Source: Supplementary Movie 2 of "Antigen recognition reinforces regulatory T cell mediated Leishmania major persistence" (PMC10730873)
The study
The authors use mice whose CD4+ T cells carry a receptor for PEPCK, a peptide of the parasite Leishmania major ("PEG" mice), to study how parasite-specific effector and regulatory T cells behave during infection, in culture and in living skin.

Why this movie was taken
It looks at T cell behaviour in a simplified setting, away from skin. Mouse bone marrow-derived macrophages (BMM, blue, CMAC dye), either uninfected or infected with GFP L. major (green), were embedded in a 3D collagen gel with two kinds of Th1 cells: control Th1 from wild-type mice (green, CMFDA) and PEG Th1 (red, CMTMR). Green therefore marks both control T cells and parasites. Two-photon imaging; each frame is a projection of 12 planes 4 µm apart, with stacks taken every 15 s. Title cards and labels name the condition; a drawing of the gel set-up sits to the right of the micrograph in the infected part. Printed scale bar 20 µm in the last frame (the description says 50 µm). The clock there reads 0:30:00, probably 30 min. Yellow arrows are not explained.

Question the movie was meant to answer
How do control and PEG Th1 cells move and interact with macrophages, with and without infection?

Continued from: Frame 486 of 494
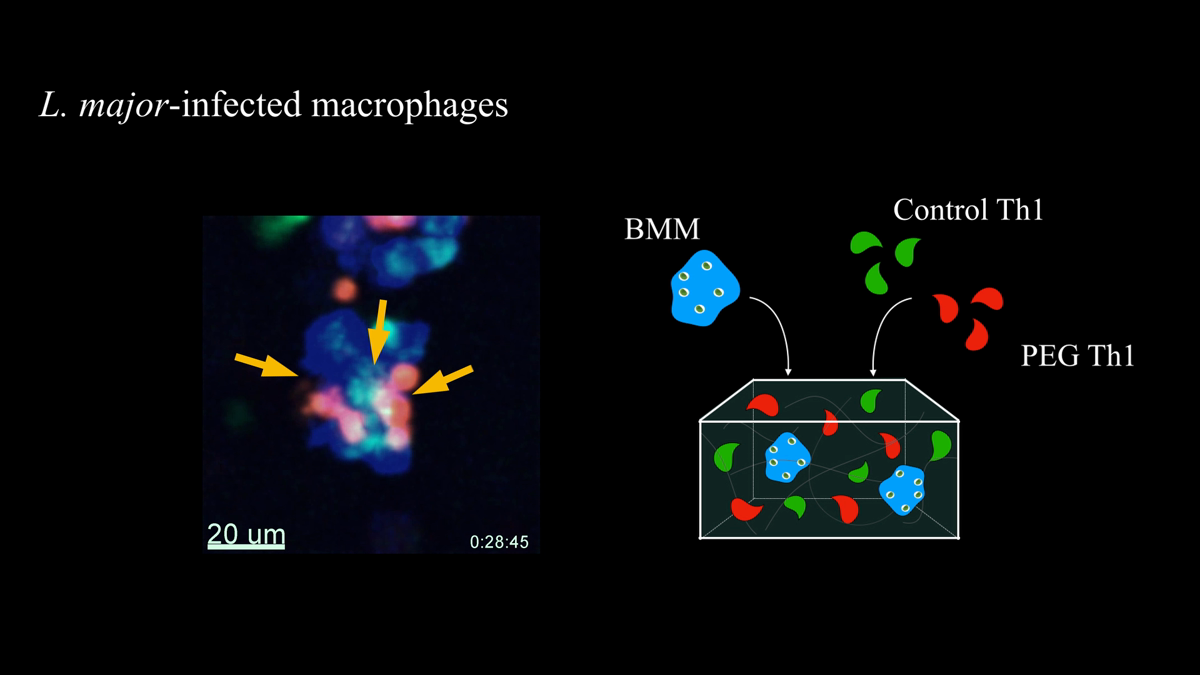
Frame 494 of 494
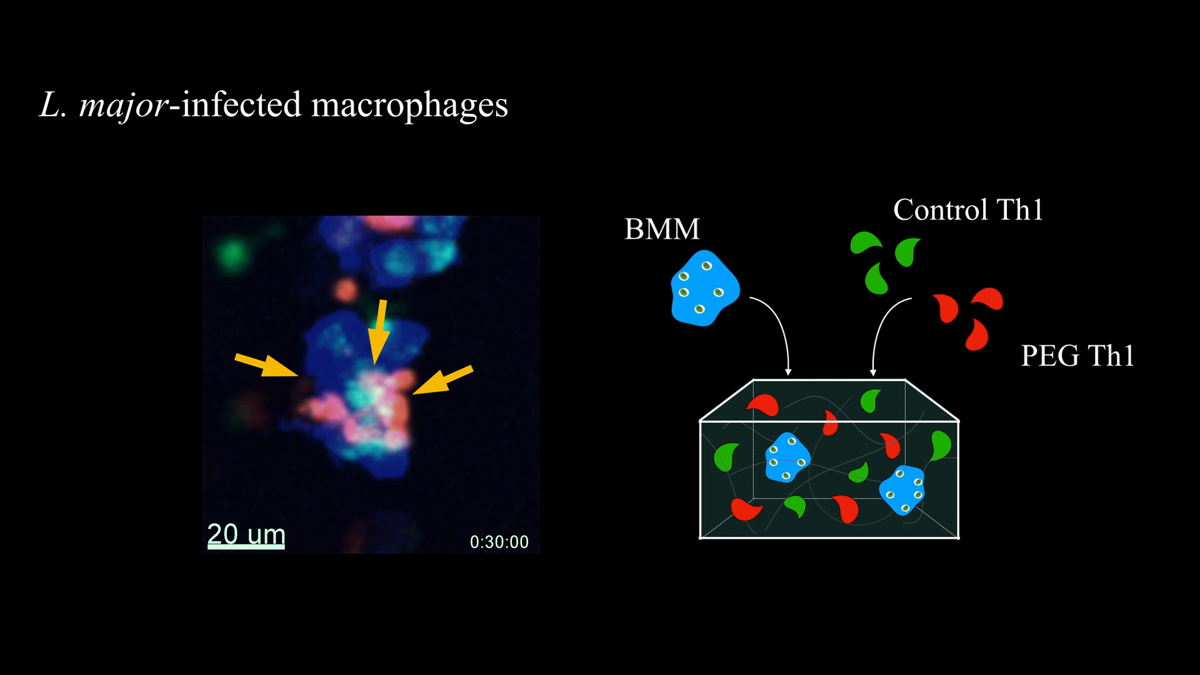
The infected macrophages end the half hour still holding their PEG Th1 cells, which keep remodelling their contacts rather than freezing. The round cell on the cluster's right edge elongates inward by 29:15, and PEG signal spreads over the GFP-rich centre and the lower macrophage, so these cells are probably spreading their synapses or scanning for more PEPCK. The lower macrophage again extends a thin process by 29:30–29:45, as it has done several times.

A control Th1 cell passes to the side at roughly 10–12 µm/min, its body rounding at the front while a tail trails, so the gel still permits normal crawling. The signal on the upper right macrophage dims as a faint extension appears beyond its edge, favouring a departing control visitor over parasites.

Overall, the movie supports longer PEG retention with infection, mixing arrest with slow patrolling. Overlapping cells limit individual contact times, the cluster offers more surface than the well-imaged lone uninfected macrophage, and one poorly imaged uninfected macrophage kept a control cell and PEG signal beside it for nearly half an hour. IFN-γ delivery and parasite killing remain unseen.

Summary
Th1 cells search collagen by amoeboid crawling and should arrest where their receptor finds its peptide on MHC class II. With uninfected macrophages (0:00–30:00), the crawling cells of both populations kept moving. One PEG cell crawled past at about 12 µm/min, and another probably touched for about a minute from 28:15 and was still 2–3 µm away at the end. Three control cells visited the same macrophage for under 2 to nearly 5 minutes, sliding along or across it before leaving. There is one exception: beside a second, partly out-of-depth macrophage, a compact control cell and PEG signal cut off by the field edge stayed for almost the whole half hour.

In the separate infected gel, PEG cells already occupied a macrophage cluster at 0:00. By 7:30 three had outlasted the uninfected crawling visits, and PEG signal stayed at the central right position to 28:45. PEG signal also persisted among macrophages at the field edge. Some PEG cells rounded up; others stretched, slid between macrophages or shifted contact, and one disappeared by 22:15. Control cells kept visiting and mostly moved on at about 10 µm/min, two after more than six or seven minutes. At 30:00 PEG cells still covered the cluster's GFP-rich centre. This fits PEPCK recognition strengthening adhesion, though neither peptide display nor receptor signalling was seen.

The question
Partly. Without infection, crawling cells of both populations touch the well-imaged macrophage briefly (frames 121–312; the second control visitor is clear of it in frame 222). With infection, PEG cells are retained (frames 313–494) while controls mostly pass through: one crosses the lower macrophage by frame 341, and another crosses the cluster and leaves between frames 403 and 424. PEG retention mixes arrest with slow patrolling. The comparison supports antigen-dependent retention but does not prove it: it has one field per condition, one PEG approach timed without infection and cut short, a lone macrophage against a cluster, long-lingering cells of both kinds at the second uninfected macrophage, and overlapping cells whose identities blur. Function is not shown.

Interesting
1. PEG cells patrol infected macrophages while staying attached (7:30, 15:45, 20:30–28:45). They may form kinapses and sample several hosts; in other work kinapses can last for hours [PMC5775504]. Tracks merge here, but in the study's companion gel with control Tregs (Supplementary Movie 3) what looks like one well-separated PEG Th1 cell slides from one infected macrophage to its neighbour and stays with the pair from 11:30 to 28:15. Moderate to good confidence. Sparse labelling, a calcium reporter and graded PEPCK doses would show whether weaker signalling favours sliding.

2. Some cells stay put for a reason other than PEPCK. An isolated round PEG cell just above the infected cluster shifts less than 2 µm in 30 minutes without an apparent macrophage, and a compact control cell stays beside the second uninfected macrophage. They could be dying, trapped, or touching something unlabelled or out of depth. The stillness is fairly certain, its cause is not. A viability dye, a calcium reporter and unprojected stacks would separate these, and such cells should not count as antigen-driven contacts.

3. The lower infected macrophage repeatedly extends and withdraws thin processes (21:00–21:30, 25:30, 27:00, 29:30–30:00), while the lone uninfected macrophage stays round. T cells may be pulling on it or activating it, or it may simply be spreading. The processes are clear, the cause is not. Compare infected macrophages with PEG cells, with controls only and with IFN-γ blockade, using a membrane marker and an iNOS readout.

